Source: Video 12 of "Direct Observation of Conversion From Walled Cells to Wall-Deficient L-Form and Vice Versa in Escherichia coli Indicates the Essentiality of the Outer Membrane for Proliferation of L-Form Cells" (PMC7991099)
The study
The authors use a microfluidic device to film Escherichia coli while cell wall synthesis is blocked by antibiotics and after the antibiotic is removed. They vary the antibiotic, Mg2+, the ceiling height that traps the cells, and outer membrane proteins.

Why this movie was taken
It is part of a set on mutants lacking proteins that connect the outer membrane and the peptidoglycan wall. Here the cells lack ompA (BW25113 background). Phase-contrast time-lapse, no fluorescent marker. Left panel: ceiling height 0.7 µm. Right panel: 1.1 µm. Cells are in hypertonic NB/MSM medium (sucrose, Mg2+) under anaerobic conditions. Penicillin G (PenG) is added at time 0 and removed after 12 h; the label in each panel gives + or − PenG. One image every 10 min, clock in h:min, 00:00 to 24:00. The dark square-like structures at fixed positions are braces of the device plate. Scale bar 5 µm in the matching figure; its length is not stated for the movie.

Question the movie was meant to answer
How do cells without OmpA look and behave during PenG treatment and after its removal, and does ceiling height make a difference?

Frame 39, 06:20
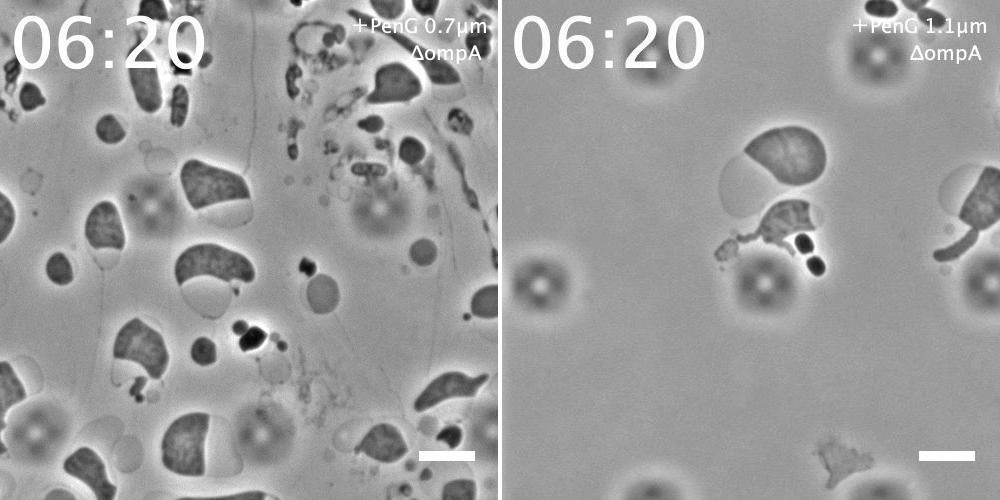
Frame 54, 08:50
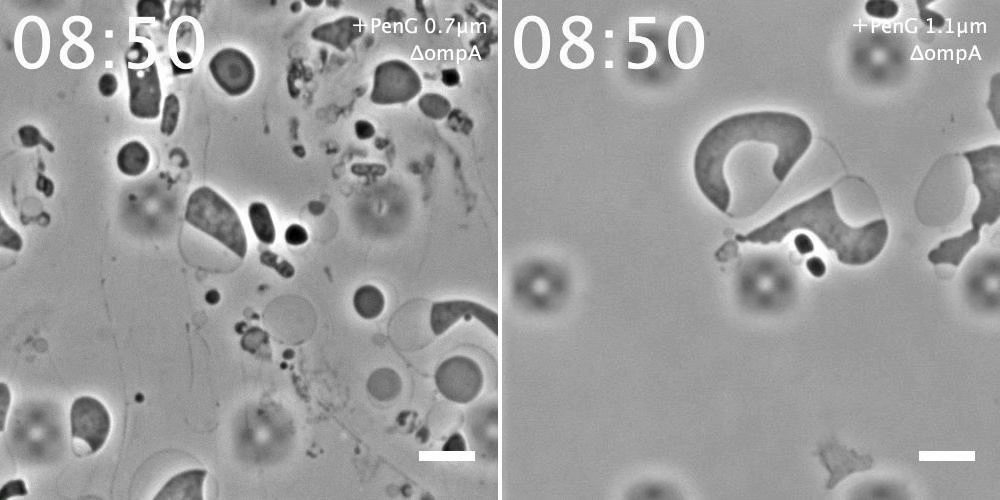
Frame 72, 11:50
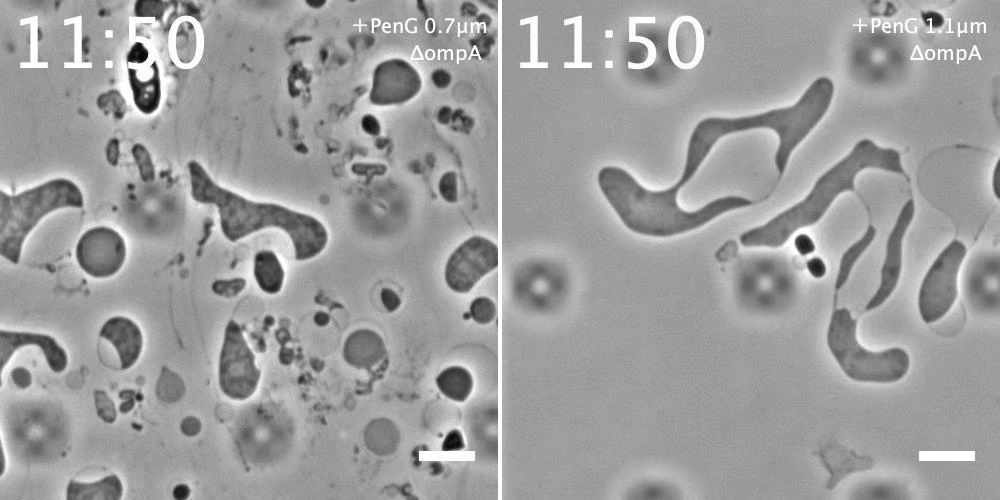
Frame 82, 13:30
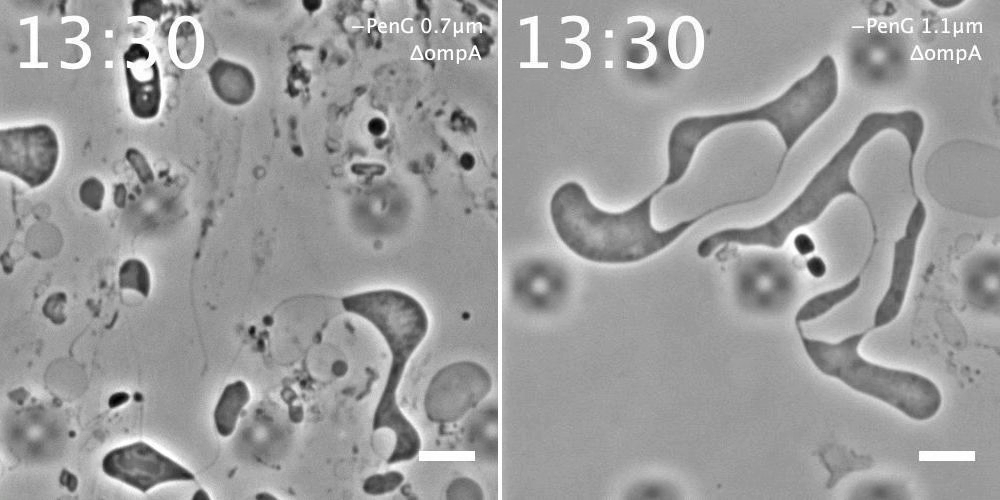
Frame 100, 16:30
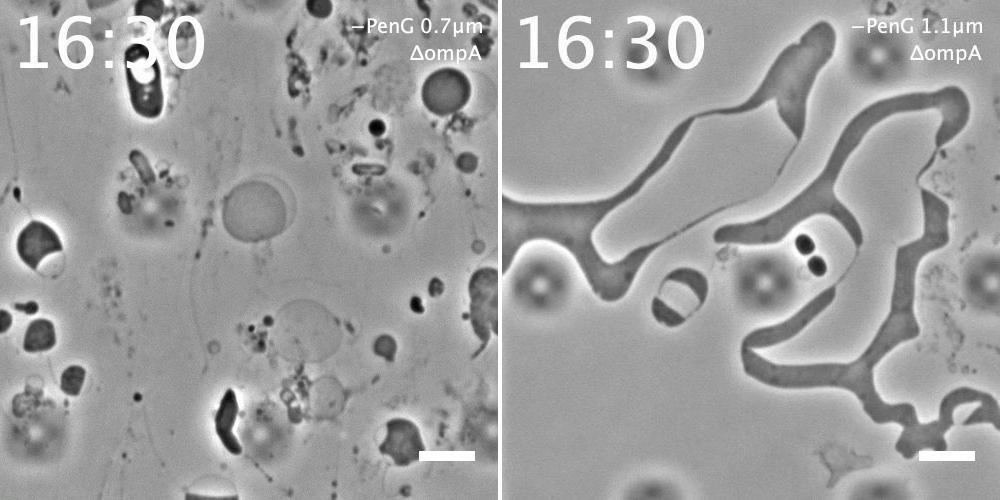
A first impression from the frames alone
The horseshoe cytoplasm closes into a ring around a clear compartment, then reopens. Seen: an open horseshoe at 08:50 and 09:30 looks like a closed ring at 10:10 and 10:50. The ring stretches into two lobes joined by two strips at 11:30–11:50, and one strip thins to a thread by 15:00–15:40. Inference: either the two arms of one inner membrane fused with each other and made a handle-shaped cytoplasm, or they only touched. The two-strip geometry lasting hours favours fusion. Cytoplasm with a ring topology would be an unusual state for a bacterium and could let DNA and protein travel around a loop.

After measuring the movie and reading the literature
The cytoplasm horseshoe never closes into a ring
In one wall-less E. coli cell without OmpA, the dark cytoplasm curves into a horseshoe around a pocket of clear fluid, but its two ends stay well apart in every frame checked and only a thin pale line, most likely the outer membrane, joins them, so no ring of cytoplasm was seen.

The closing test cannot be completed in full: proof against any exchange between the arms needs a cytoplasmic fluorescent protein, and this movie has no marker. What phase contrast can show speaks against a ring.

Without a wall, E. coli under penicillin swells, and clear fluid, which the authors identify as periplasm, gathers at one side while the dark cytoplasm bends around it. The first reader thought the bent cytoplasm of one ΔompA cell joined its own ends at about 10:10.

At full resolution it does not. In 21 of 21 frames from 09:00 to 12:20 the arms stay at least 27.6 pixels apart, roughly 2.5 µm if the bar is the figure's 5 µm. The darkest route across the mouth reaches at most 0.08 of cytoplasm contrast in all 21, against 0.60-0.85 in 7 of 7 frames where the outer strip is visibly continuous. A painted bridge only 2 pixels wide is detected as closing a compartment; the real frame has none. The mouth is crossed by a thin line whose median contrast, 9.9-16.5 grey levels, matches the free outline of the same cell earlier (12.0-23.9) and not cytoplasm (50-74). The later thread is this line made longer. Nothing closed, so nothing reopened.

Three results go the other way, weakly. Parts of the line darken to 24-33 grey levels from 10:40. Mid-gap contrast reaches 0.21 at 12:00. And the path test can miss a very thin neck. A hidden film or tether keeps about 3%.

So the seen part is an open crescent in this one cell. That the line is outer membrane, and why the space swells, are inferred. Open crescents also appear in four of five other 1.1 µm panels viewed: two wild-type, lppΔK58 and Δpal, but not clearly in Δlpp. No closed ring was seen in those sampled frames; unviewed frames are untested.

The paper describes these cells as voluminous, with a large periplasmic space; Figure 6C shows this cell at 08:00 and 12:00, and Figure 2 shows wild-type crescents. Faster outer-membrane growth is described in other spheroplasts. Nothing new is left to claim.

One leftover: the outer strip fades to background at 12:00-12:30, as the drug is removed, and refills by 14:10. Severing and re-fusion is possible, but a neck thinner than the microscope resolves is far likelier. The ring claim should be dropped.

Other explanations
1) Arms fused into a ring: about 1%. Against: gap never below 27.6 px; path contrast at most 0.08 in 21 of 21 frames; a 2 px bridge would be found. For: only the look of small stills. 
2) Arms touched without fusing: under 1%. Against: the same gaps. A touch between 10 min frames is not directly excluded but would need about 28 px of closing and reopening. 
3) Invisible inner-membrane tether or thin cytoplasmic film along the mouth: about 3%. For: line partly darker from 10:40 (24-33 grey levels), mid-gap 0.21 at 12:00, small dark beads after 15:50; the path test can miss a thin neck. Against: median line contrast equals that of the free arc. 
4) Focus, drift or splice artefact: under 1%; shapes evolve smoothly. Halo brightens the gap and lowers path values, but does not move the tips.

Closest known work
Nearest opened: PMC7991099 (source): same strain, same cell, large periplasmic space with intact outer membrane; it makes no claim about topology. 
PMC7264237 (opened): Lelliottia amnigena spheroplasts form a large periplasmic space because outer membrane grows faster than plasma membrane; true cytoplasmic vacuoles are separate structures. Same: swollen periplasm. Differs: species, method, no horseshoe described in the passages read. 
Abstracts only, not opened: PMC9500057 (internal vesicles by invagination in Kitasatospora L-forms), PMC5123018 (Listeria L-form vesicles and pearling), PMC5487896 (Thermosipho outer membrane balloons holding several cell bodies). 
Left as new: nothing established. Only a negative detail (the horseshoe stays open in this cell).

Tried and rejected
First crops were offset and cut off part of the cell; replaced by checks. A hole count with adaptive masks was discarded because neighbouring cells merged into the mask. The movie-wide ring search reported persistent holes in ΔompA, Δpal, Δlpp and both Video 2 panels, and none in WT Video 1 or lppΔK58. The main-movie one near (644,208), frames 72-91, lies in the thick left lobe, pale in phase, so probably shade-off; the others were not each inspected, so I draw no absence claim from this search. The most ring-like Δpal cell is an open crescent, with a cytoplasm tip split off at frame 27. The small banded cell at 15:20-20:00 is two caps under one outline with beaded links; whether those links hold cytoplasm is untested.

